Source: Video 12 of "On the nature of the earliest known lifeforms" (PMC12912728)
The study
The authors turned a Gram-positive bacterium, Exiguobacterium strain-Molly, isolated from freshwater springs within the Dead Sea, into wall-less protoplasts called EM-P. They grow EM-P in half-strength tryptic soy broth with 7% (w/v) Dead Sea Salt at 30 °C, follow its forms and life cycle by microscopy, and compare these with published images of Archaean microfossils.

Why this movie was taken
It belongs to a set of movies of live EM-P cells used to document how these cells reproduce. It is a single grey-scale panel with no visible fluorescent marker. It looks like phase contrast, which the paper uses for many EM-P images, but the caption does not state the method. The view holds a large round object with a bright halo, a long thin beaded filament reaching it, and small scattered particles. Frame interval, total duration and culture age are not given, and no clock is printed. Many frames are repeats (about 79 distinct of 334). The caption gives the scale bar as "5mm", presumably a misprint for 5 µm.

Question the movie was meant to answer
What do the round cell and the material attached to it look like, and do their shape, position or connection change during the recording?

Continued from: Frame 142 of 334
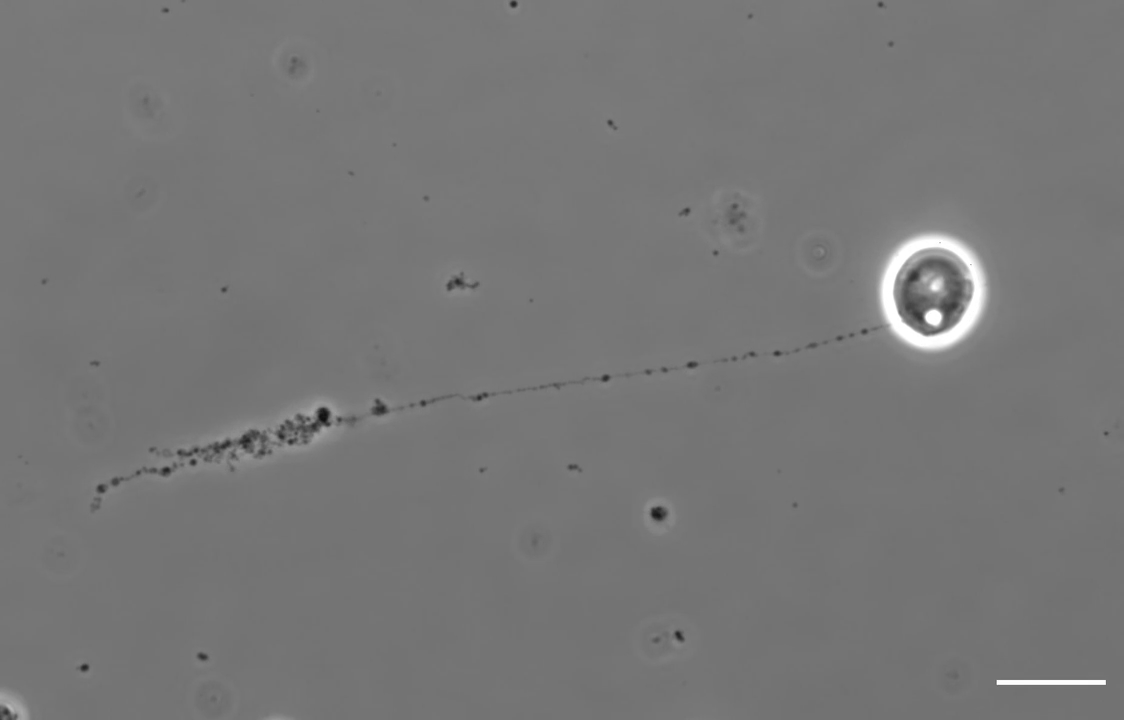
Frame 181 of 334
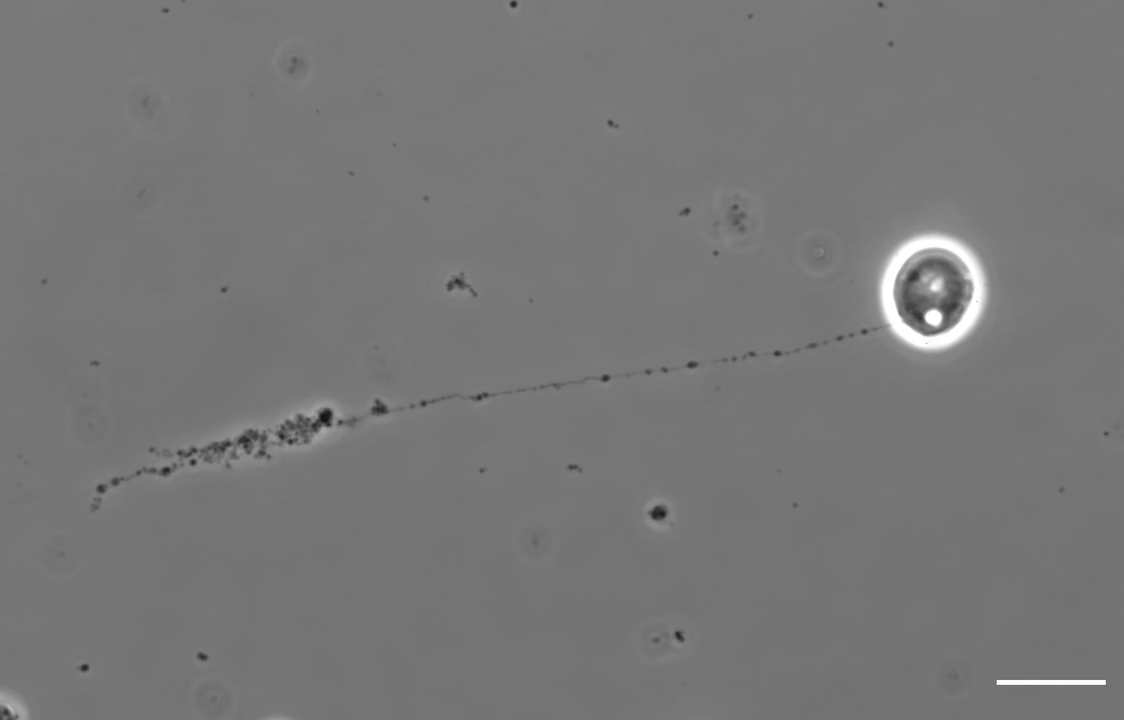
The cell and its beaded strand still show no growth, fission or bead transport, while the separate clump's arm continues to sample new shapes around a fixed base. From an upward-curled tip, the arm levels and slants down, returns to nearly level, then hooks sharply downward before straightening into a slant. It bends both ways, as thermal motion would bend a short chain of softly linked granules with no set curvature. Its length along the chain is about the same when level, hooked and slanting, whereas a rigid hook rolling about its own axis would look clearly shorter when it looked straight, so soft links are now likely.

The granules just behind the large dark body shuffle and end slightly more closely packed, and the dark body shifts only about 0.1 µm (if the bar is 5 µm). None visibly leaves, so the cluster remains bound together and there is no sign of daughter release.

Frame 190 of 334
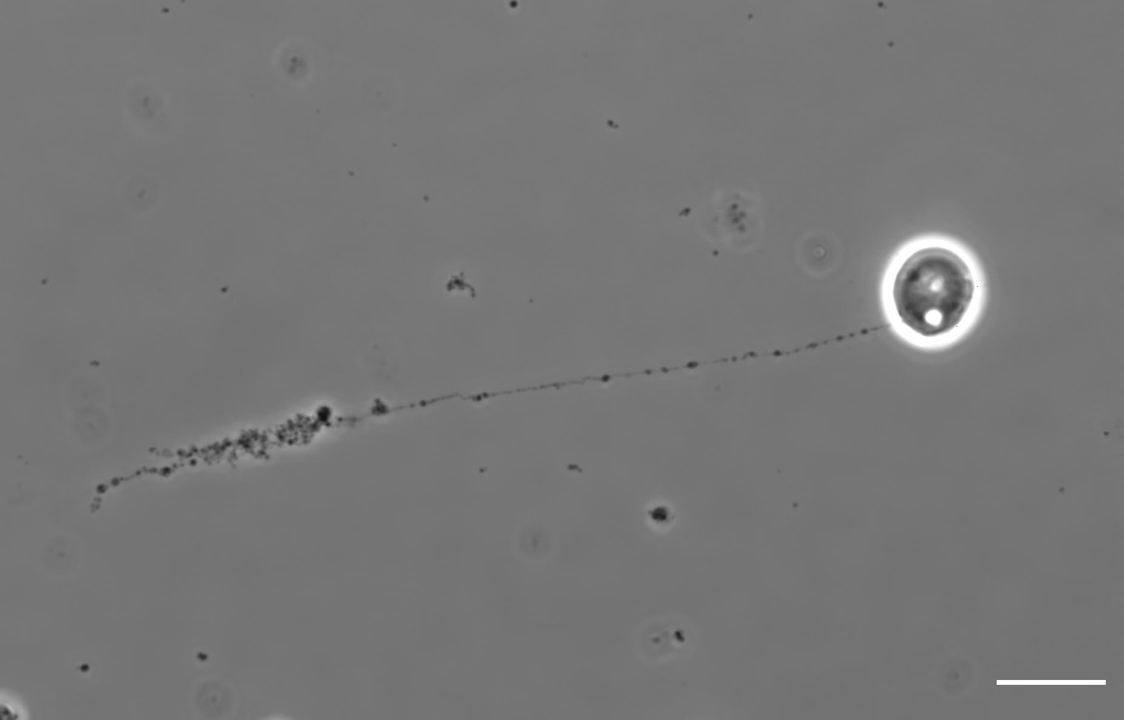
The cell and its beaded strand show no growth, fission or bead transport, and movement is still confined to the loosely held bodies. The large dark body at the cluster's head shifts about 0.1 µm (if the bar is 5 µm) away from the strand's line, so a small granule at its base shows more clearly. The first beads of the strand stay in place, so the dark body probably pivots on a short, flexible link. The shift is within its earlier jostling and is not a step toward release.

The separate clump's arm goes from a straight slant to a hook with its tip pointing down, a shape it has taken before, without shortening along its length. Thermal bending of softly linked granules explains this. The loose dark body turns from a rounded to a broader outline with almost no travel, so it is probably not spherical, and its change of outline is no evidence of division.

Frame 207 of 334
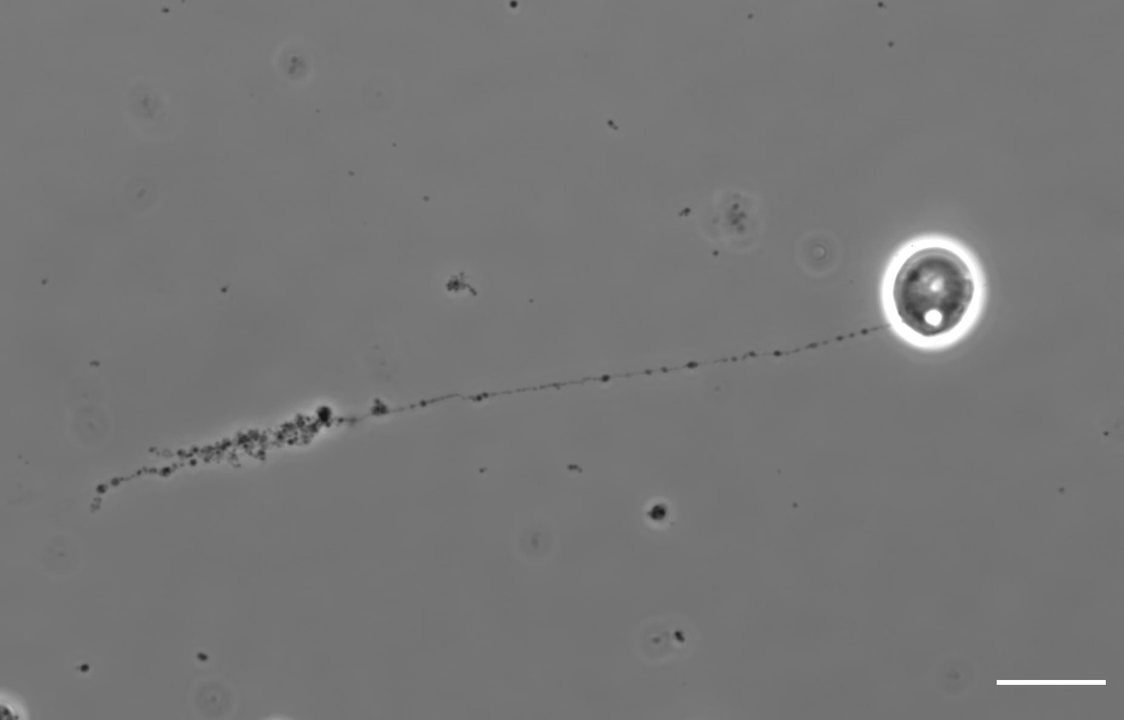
The cell and its beaded strand show no growth, fission or bead transport, and this time the cluster's head is quiet too. The large dark body holds its place beside the first beads, so its shift away from the strand's line at frame 190 has not grown into separation. That fits a body resting on a short tether.

The separate clump's arm eases from its hook, bends down again, then relaxes to a slant with its base fixed. This is the wavering expected of a soft chain in Brownian motion. The arm has not come back near level since it first hooked after frame 168, so its preferred direction may have shifted, perhaps because a link near its base turned or stuck. The loose dark body regains a rounder outline while moving only about 0.1–0.15 µm (if the bar is 5 µm). Losing the broader shape so readily supports turning of an uneven body, and argues against the start of division. Nothing here shows reproduction under way, though the unknown time scale leaves slow growth possible.

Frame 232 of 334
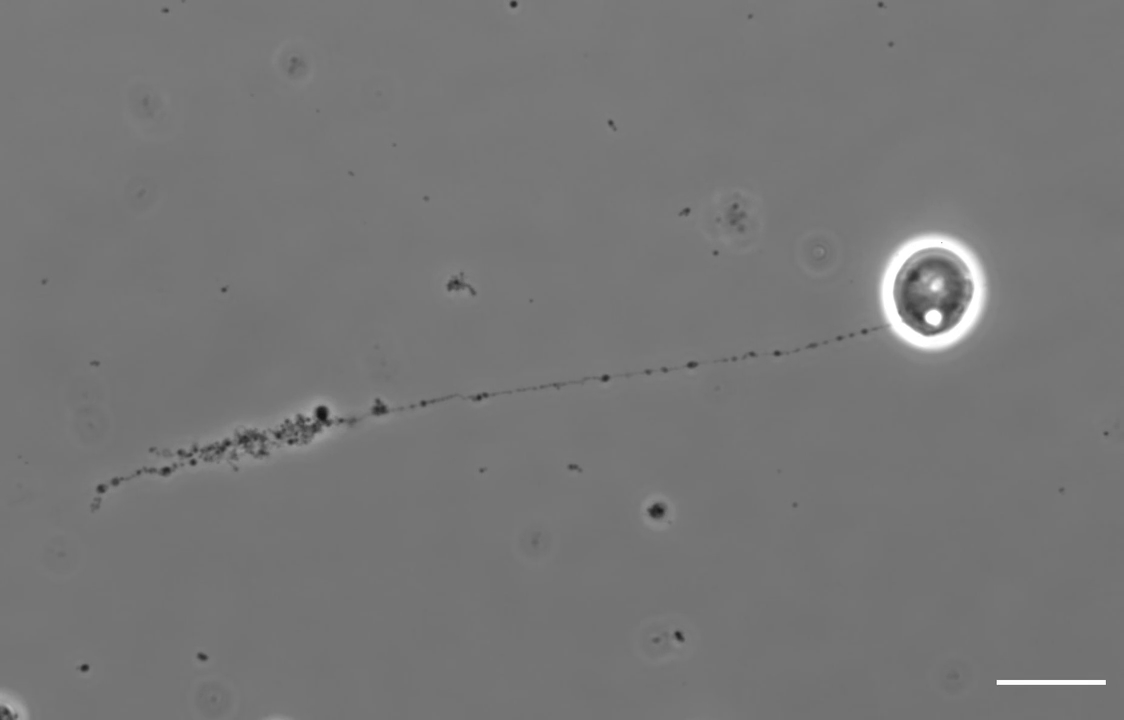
The cell and its beaded strand still show no growth, fission or bead transport. The large dark body at the cluster's head stays almost still for most of the interval, then shifts about 0.1–0.15 µm away from the strand (if the bar is 5 µm) without pulling the first beads along. Its excursions have stayed this small throughout, so a short, flexible tether still explains them better than gradual release.

The loose dark body shifts slightly in a similar direction at about the same time. Chance thermal motion is enough to explain this; a slight drift of the medium is possible, but the separate clump and the strand do not follow.

The separate clump's arm looks shorter for part of the interval and its tip darker, then it lengthens again into a slant. Its outer granules have probably tilted out of the focal plane or folded onto each other, another shape open to a soft chain. Granules along the cluster's underside rearrange a little, with none clearly leaving. The connection therefore looks stable at this time scale, but that cannot show whether the strand is a living outgrowth or inert remains.

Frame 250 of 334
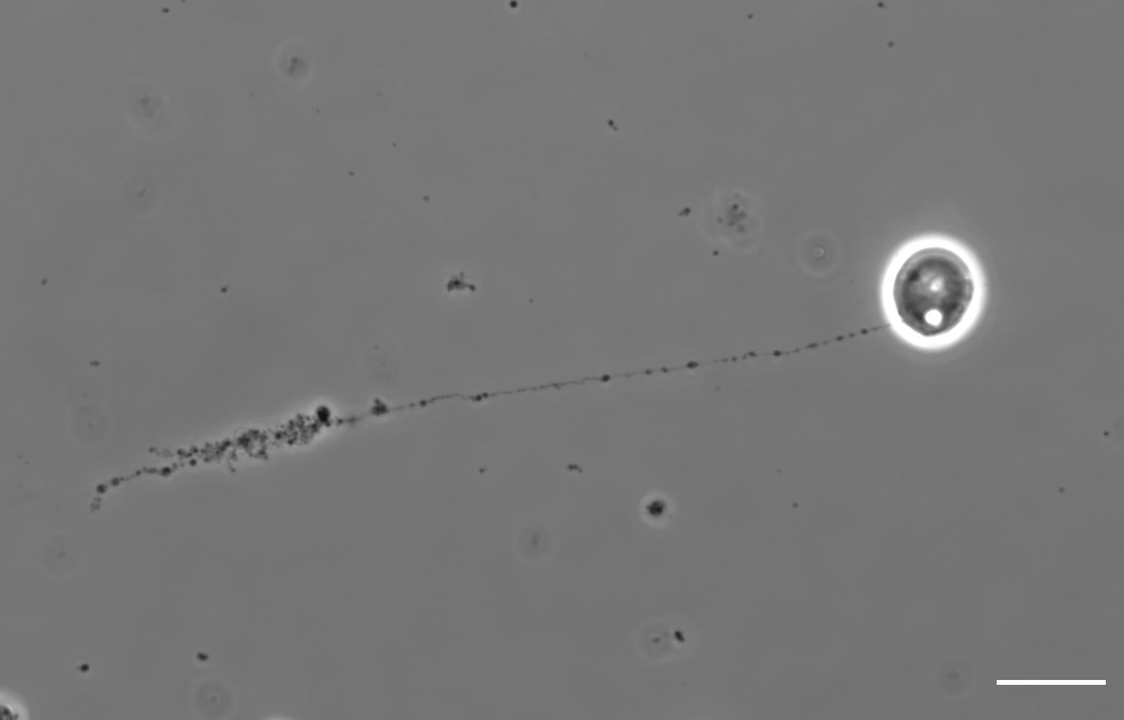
The cell and its beaded strand show no growth, fission or bead transport, while the cluster's large dark body reverses its last excursion. It settles back toward the strand by about 0.1 µm (if the bar is 5 µm) and then barely moves, with the first beads still in place. Such a return is expected of a body on a short tether, and it argues against gradual release.

The loose dark body wavers and ends shifted slightly the opposite way, toward the strand from its other side. The two bodies therefore no longer move together, which makes the slight drift of the medium I allowed at frame 232 less likely than independent thermal motion.

The separate clump's arm folds into its tightest hook so far, with the tip turned back toward the clump, then opens into a short, shallow slant with a dark tip. It could not fold back like this and also have looked long and straight earlier unless its links bend, so the arm is a flexible chain. Bending of this kind needs no living activity, so it does not show whether the strand and granules are reproductive products or remains.

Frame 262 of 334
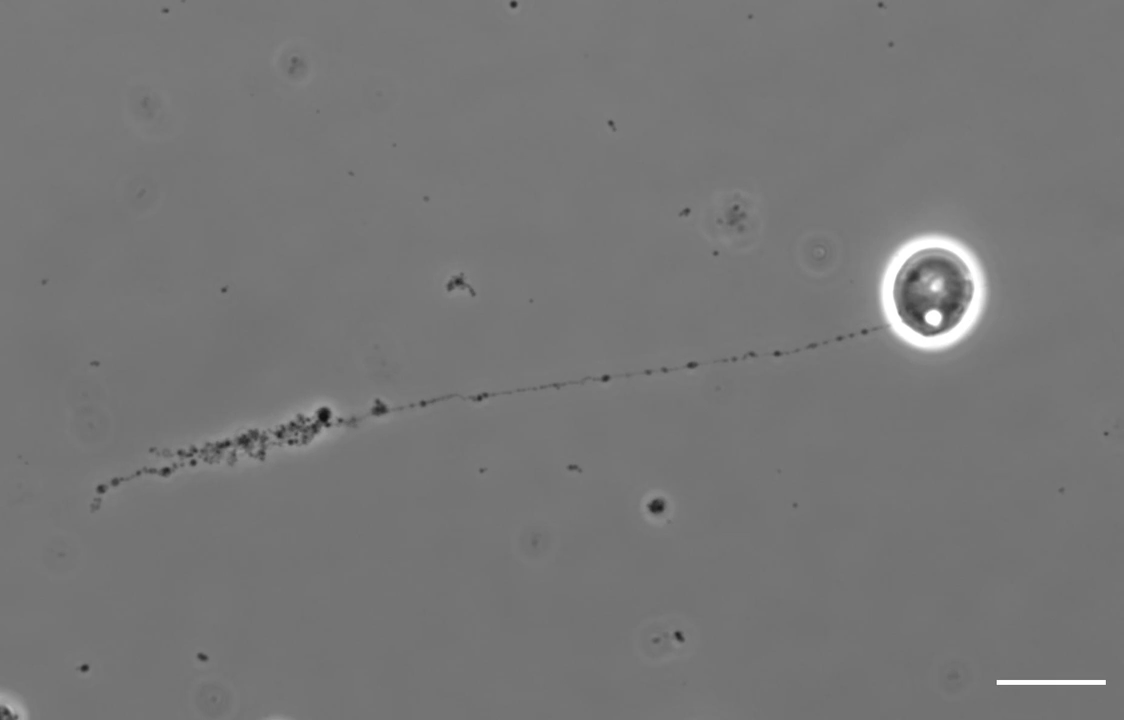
The cell and its beaded strand show no growth, fission or bead transport, and the cell has not visibly rolled either: its bright inclusions keep the same positions relative to each other and to the point where the strand meets the halo. A round body this large turns slowly by thermal motion, taking tens of seconds in a watery medium, so this fits either adhesion to the glass or a short recording.

Movement remains in the loosely held parts. The separate clump's arm starts in a shallow slant, folds into a tight hook, then opens into a steep slant with its base fixed. The loose dark body shifts about 0.1 µm (if the bar is 5 µm) and changes its outline slightly, probably by turning. The very faint speck that has stayed beside it since the first frame dims and then sharpens again, probably by moving through focus. It has travelled partly round the body at a nearly constant distance, so a flexible link probably holds it, and nothing here suggests that it is newly shed. The cluster's large dark body stays in place, with no sign of daughter release.

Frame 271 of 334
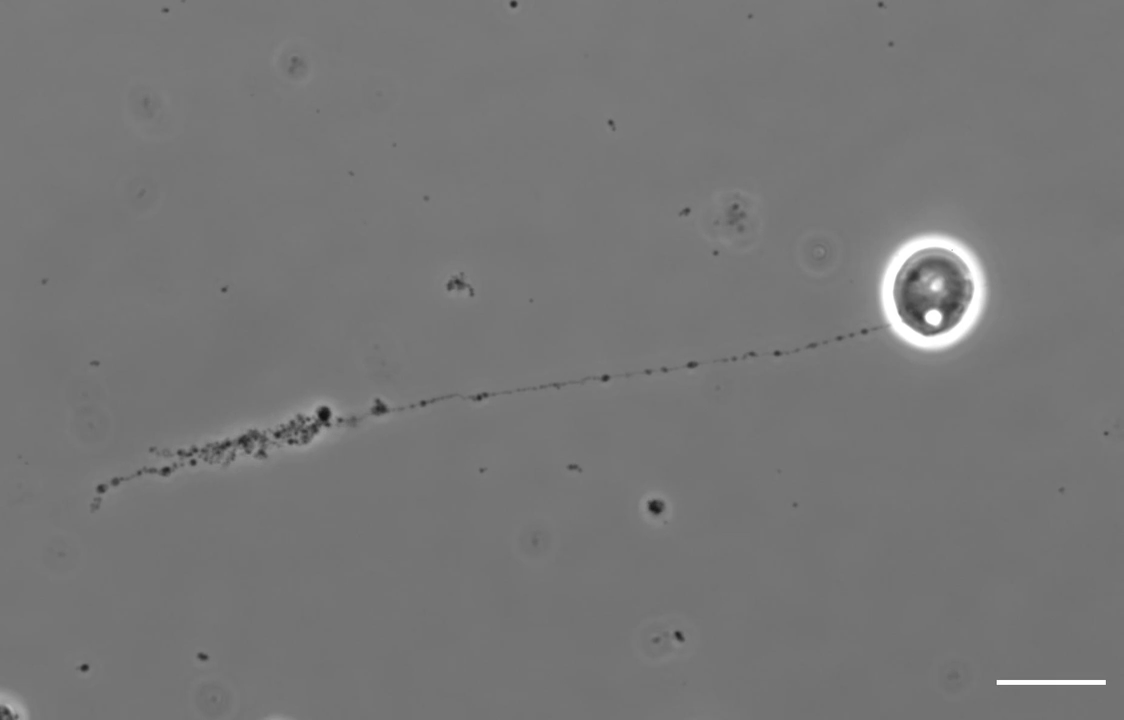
The cell and its beaded strand show no growth, fission or bead transport. The beads nearest the cell keep their order and spacing up to the halo, and the cell's bright inclusions stay in place.

The faint speck beside the loose dark body stays about 0.8–0.9 µm from it (if the bar is 5 µm), while the body shifts less than 0.1 µm and turns slightly. An object that small should diffuse away faster than its larger neighbour if both were free. The speck also moves about 0.2 µm in this interval, so it is not fixed to the glass. Its persistence therefore suggests a fine, unresolved link, and it probably belongs to the body. I see no sign of it being shed.

The separate clump's arm bends from its slant back into a hook, and the cluster's underside granules shuffle without leaving, both within their earlier thermal range.

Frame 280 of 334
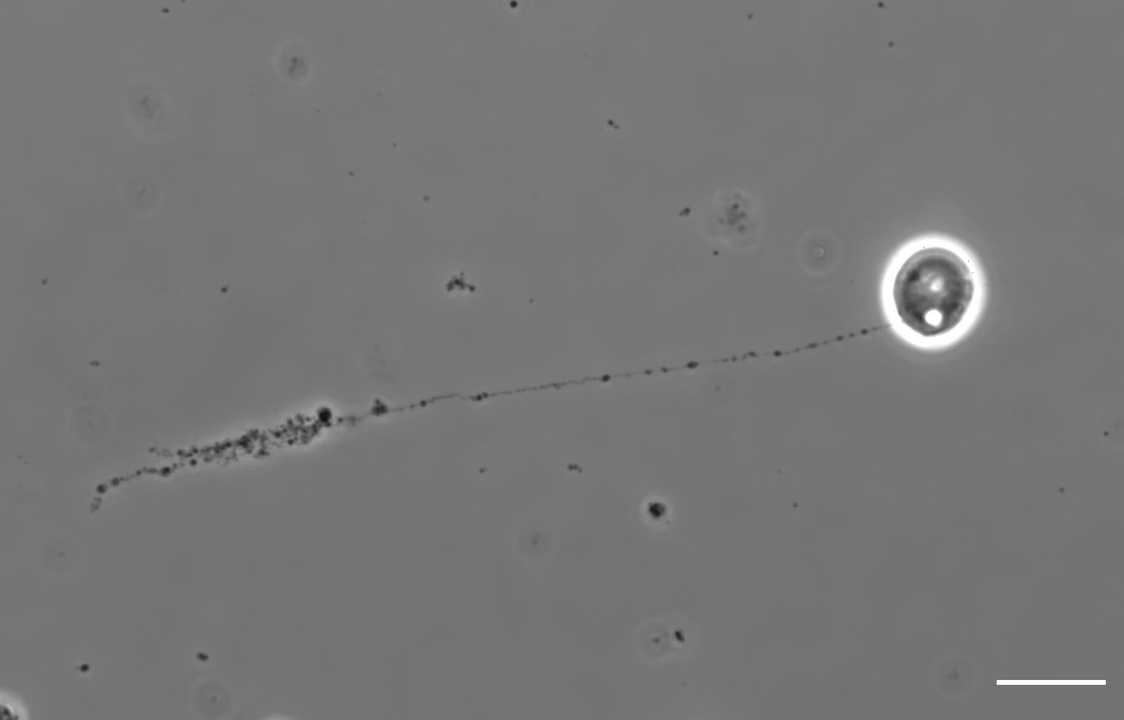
The cell and its beaded strand show no growth, fission or bead transport, and the strand's kinks and paired beads stay in place. The activity is still thermal movement of loosely held bodies: the separate clump's arm unfolds from its hook to a shallow slant around a fixed base and again looks short with a dark tip, a sequence that needs no energy from a living cell.

The loose dark body moves about 0.15 µm away from the strand (if the bar is 5 µm), while the faint speck beside it shifts by less and in another direction. The two are therefore not joined rigidly. The gap between them narrows only slightly, to just under 0.8 µm, its usual size, so a slack link remains the likelier explanation and there is no sign of shedding.

The cluster's dark body shifts by less than 0.1 µm and stays attached, so there is still no daughter release.

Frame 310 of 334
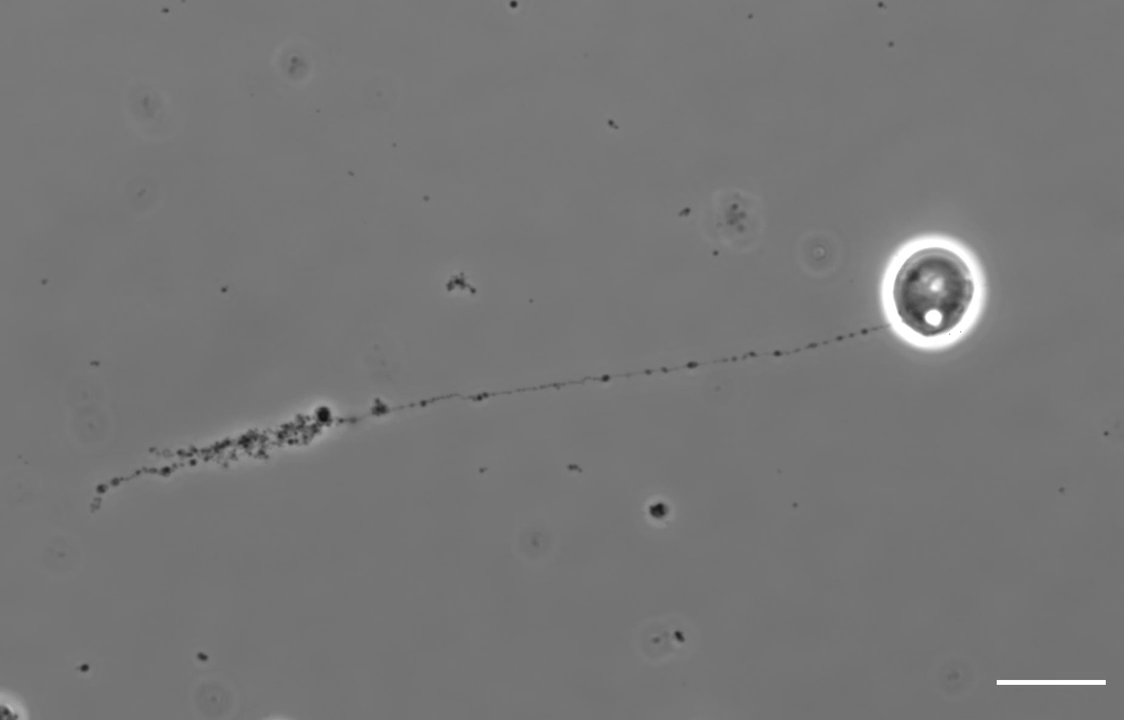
The cell and its beaded strand show no growth, fission or bead transport, and the strand still reaches the cell's halo with its kinks and paired beads in place. The interval adds only more thermal movement of the loosely held parts.

The loose dark body drifts slightly farther from the strand, then partly returns, ending about 0.1 µm from where it started (if the bar is 5 µm). Another reversal makes weak holding near the glass more likely than free diffusion. The faint speck stays 0.7–0.8 µm from it for most of the interval and is barely visible at the end; it has dimmed before and returned, so this probably reflects focus and shows neither shedding nor fusion.

The separate clump's arm keeps to a downward slant, looks shortest early in the interval with a dark tip, and then lengthens. The cluster's granules shuffle along its underside while its large dark body stays attached, so daughter release remains unobserved.

